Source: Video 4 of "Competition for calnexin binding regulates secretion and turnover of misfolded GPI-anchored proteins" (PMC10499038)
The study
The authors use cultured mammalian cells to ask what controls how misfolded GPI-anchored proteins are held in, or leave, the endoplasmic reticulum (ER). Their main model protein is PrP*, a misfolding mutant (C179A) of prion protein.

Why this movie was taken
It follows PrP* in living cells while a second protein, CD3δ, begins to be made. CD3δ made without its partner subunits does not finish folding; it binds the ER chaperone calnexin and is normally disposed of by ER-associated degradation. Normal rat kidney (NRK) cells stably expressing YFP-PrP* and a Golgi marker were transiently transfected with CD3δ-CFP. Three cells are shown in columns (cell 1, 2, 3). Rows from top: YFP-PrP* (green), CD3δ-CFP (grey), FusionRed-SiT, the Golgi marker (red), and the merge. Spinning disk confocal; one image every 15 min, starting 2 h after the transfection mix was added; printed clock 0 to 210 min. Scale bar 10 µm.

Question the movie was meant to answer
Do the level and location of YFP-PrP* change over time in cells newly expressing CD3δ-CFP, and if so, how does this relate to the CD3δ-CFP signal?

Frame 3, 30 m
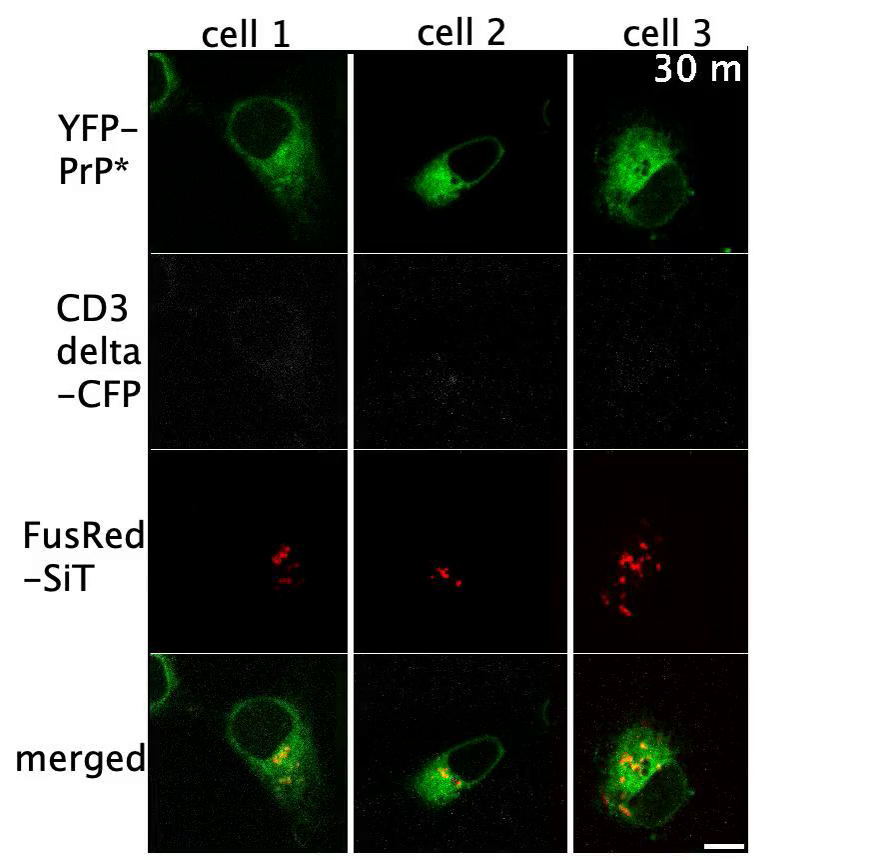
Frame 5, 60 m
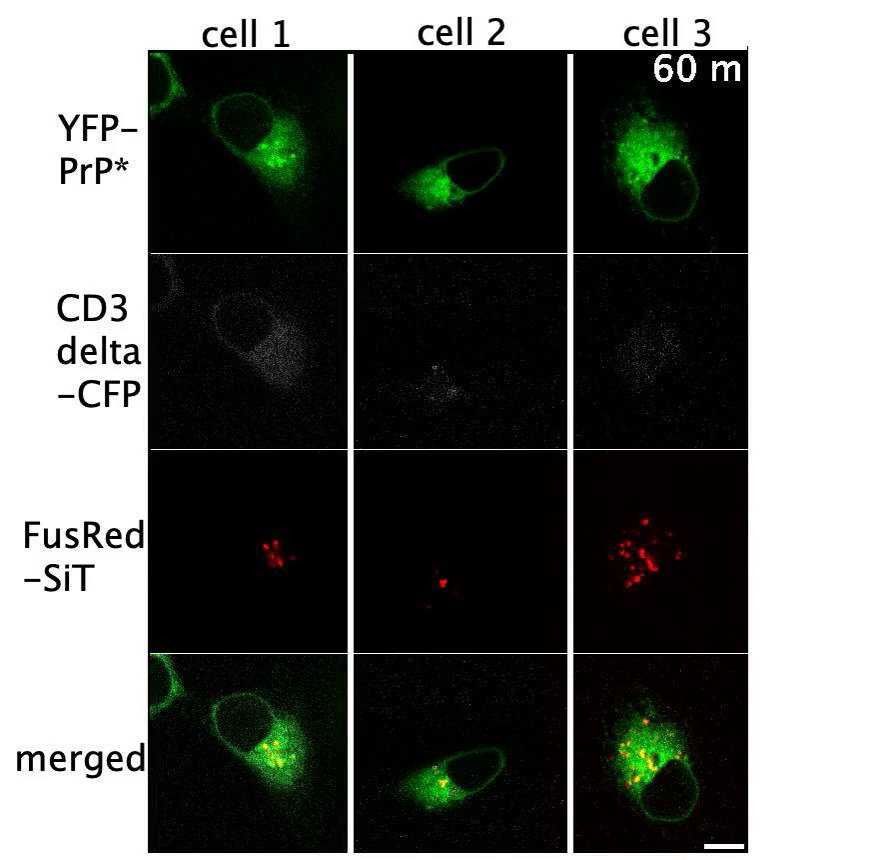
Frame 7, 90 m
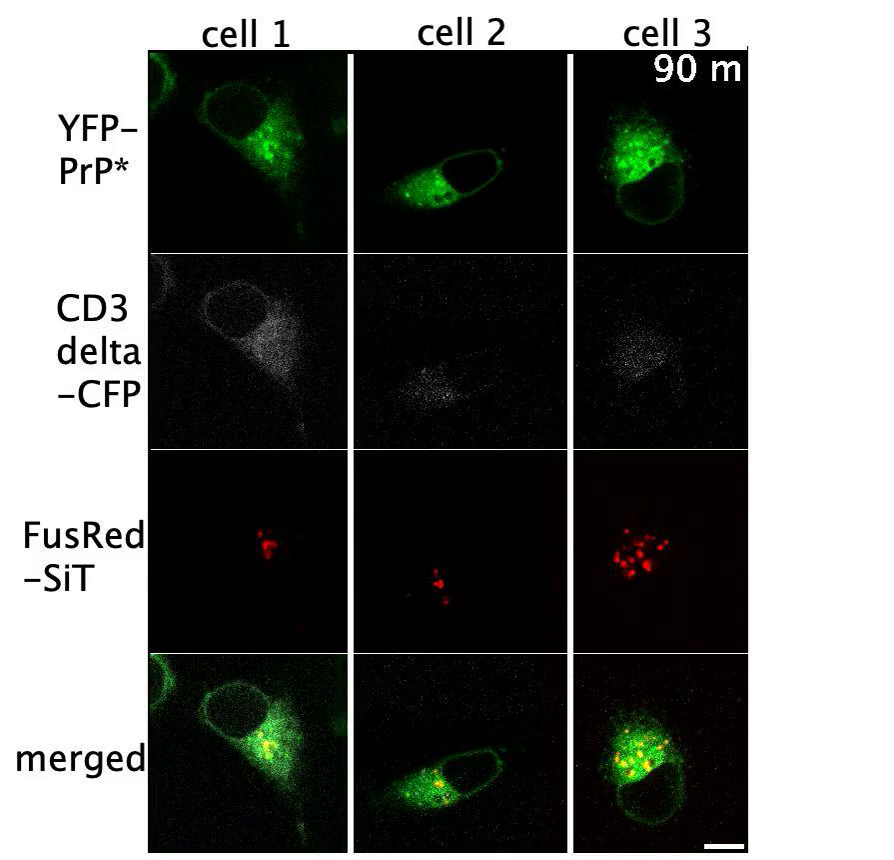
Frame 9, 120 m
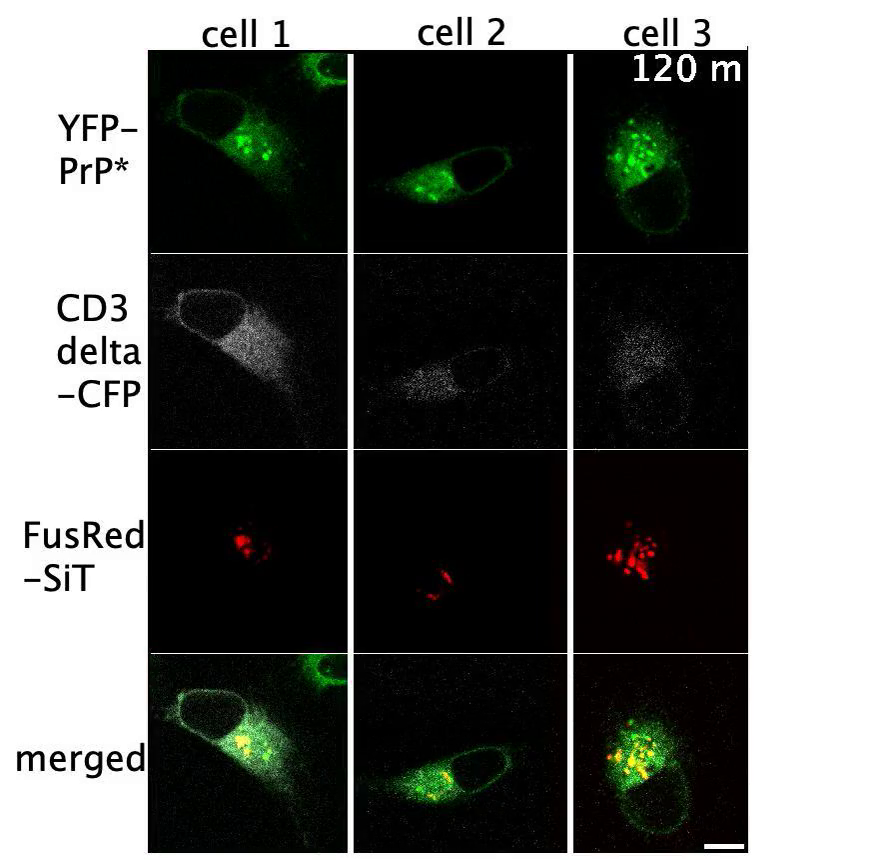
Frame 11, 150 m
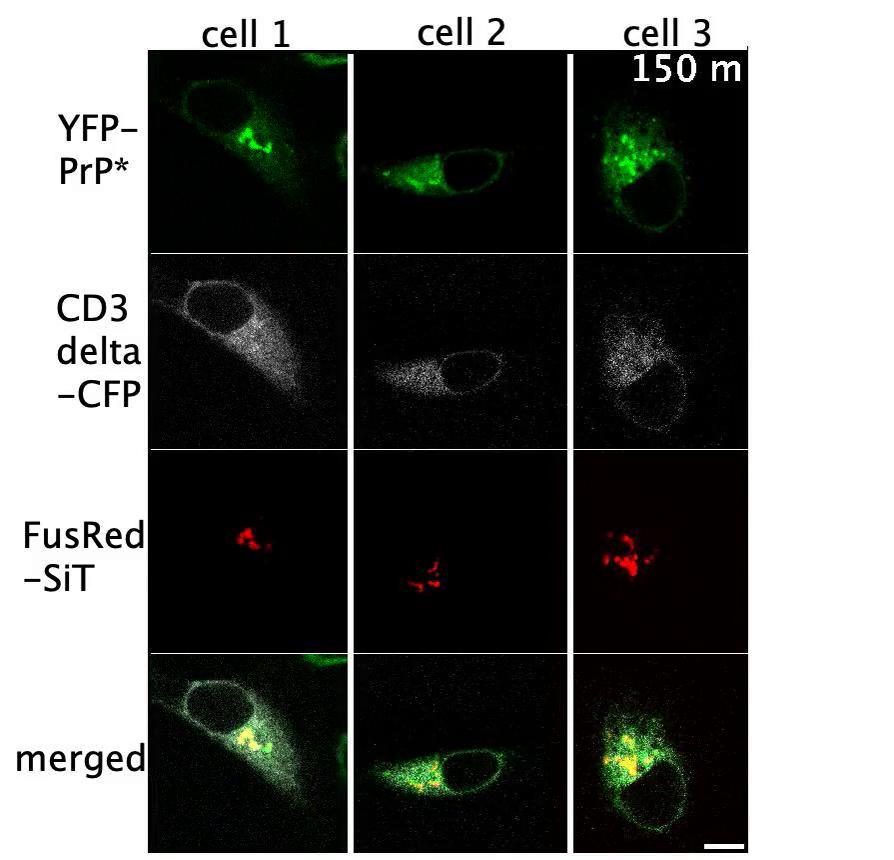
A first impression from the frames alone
Export is selective: PrP* leaves while CD3δ stays ER-like in the same cell. PrP* collects on SiT-marked elements and its ER signal falls in all three cells, whereas CD3δ keeps rising in the nuclear envelope and ER with no matching Golgi enrichment. A general failure of ER retention would be expected to let out both. Inference: the incoming client displaces PrP* from a shared retention factor such as calnexin, or a stress signal acts on a route open to GPI-anchored cargo. The movie cannot separate these.

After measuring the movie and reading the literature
Prion mutant leaves the ER; CD3δ mostly stays
In all three filmed cells, as CD3δ builds up, a misfolded prion protein moves from the endoplasmic reticulum to the Golgi while CD3δ itself shows no comparable move, which the source paper already reports and builds on.

What the movie cannot test comes first: it has no calnexin binding measurement, no CD3δ that fails to bind calnexin and no stress reporter. The cause is therefore inferred.

What is seen is clear. In 3 of 3 cells, PrP* leaves the ER as CD3δ fills it. On the nuclear envelope PrP* falls from 49 to 16, 38 to 23 and 41 to 18 display units while CD3δ rises from near zero to 61-85. PrP* gathers on the SiT-marked Golgi, with correlations of 0.7-0.9 by the end. CD3δ gives mean late correlations of 0.12, -0.14 and -0.06, and mixing in 10-20% of the PrP* pattern would have been visible. After correction for position in the cell, PrP* exceeds its surroundings at the Golgi by 41-251%, CD3δ by -12 to +17%.

Some measurements point the other way. In cell 1, CD3δ shows a consistent 9-17% late excess at the Golgi, above the random limit in 2 of 5 frames; one frame of cell 2 also passes. Bleed-through is an unlikely cause, since bright CFP-free neighbours give no CFP signal. Thicker ER or slight escape remain possible. 'No matching enrichment' holds in 3 of 3 cells; 'none' holds clearly in only 2. Before about frame 9 CD3δ is too dim to judge.

The first reader left displacement from calnexin and a stress signal both open. The paper's other experiments favour displacement: CFP-KDEL, which does not bind calnexin, leaves PrP* in place, and when DNJ raises calnexin-bound CD3δ to 1.32, calnexin-bound PrP* falls to 0.66 in a parallel experiment. Against certainty, cells making both proteins eventually die, so stress keeps about 17%. Why CD3δ stays is explained by the 2014 study: it is not exported even under acute stress, and PrP* without its GPI anchor is retained.

This is not new. The source paper says CD3δ accumulates in the ER instead of trafficking, and chose it for that reason. It plots opposite ER traces for these very cells in Fig. 9 A, shows the contrast in Figs. 7 C, 9 B and S4, draws the competition model in Fig. S5, and uses CD3δ as the late ER mask. No other movie contains CD3δ (0 of 3), while 2 of 3 show PrP redistribution under other triggers. What remains is a measured bound on CD3δ at the Golgi in three cells.

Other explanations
(1) A general stress signal acting on a GPI-specific route, about 17%. For: thapsigargin and DTT release PrP*, CD3δ is not exported under thapsigargin, and co-expressing cells eventually die. Against: thapsigargin/DTT release does not need protein synthesis and is treated as a different mechanism; CFP-KDEL has no effect. Not excluded by the movie. 
(2) Some CD3δ also leaves but is retrieved or degraded, or arrives after the movie ends, about 5% as the main reason for its ER appearance. For: cell 1 late 9-17% excess, not readily bleed-through. Against: absent in cells 2 and 3 apart from one frame. 
(3) General failure of ER retention, about 2%. Against: no PrP*-like CFP pattern in 3 of 3 cells although 10-20% admixture is detectable. 
(4) Bleaching, focus, scaling or bleed-through producing the PrP* change, about 1%. Against: rim falls while Golgi contrast rises; neighbours stay bright.

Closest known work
Nearest: PMC10499038 (source, opened): same cells, result and interpretation; left over is only a number for the lack of CD3δ Golgi enrichment. 
Nearest other: PMC4121523 (Satpute-Krishnan 2014, opened at passages): CD3δ not exported during acute ER stress and degraded by ERAD while PrP* leaves; GPI anchor and Tmp21 needed; trigger is thapsigargin/DTT, not CD3δ expression. It also reports RESET is unaffected by removing PrP* N-glycans, so under acute stress a lectin-type CNX hold is not essential to the route. 
PMC12052135 (TMED9, 2025, opened at passages): PrP* released by CNX is captured by TMED9; no CD3δ passage returned. 
PMC6541436 (2019, opened at passages): a notably invariant PrP* interactome during transit, so release from chaperones may be incomplete; no CD3δ passage returned. 
Guo et al. 2020 (PMC7705322): seen only as a reference, not opened.

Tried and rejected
Raw Golgi/ER ratio for CFP: confounded by ER thinning outward, replaced by high-pass correlation, injection and position-corrected tests. Mask-based nuclear rim failed in most frames; replaced by ray tracing. The first random-placement null had few valid placements in cells 2 and 3; the second has 63-282. Upper-left neighbour rejected as bleaching control because it moves and turns CFP-positive. Bleed-through as the cause of the cell 1 excess: not supported. The early rim fall against the paper's lag was not pursued, because rim intensity and total ER-mask intensity are different quantities.

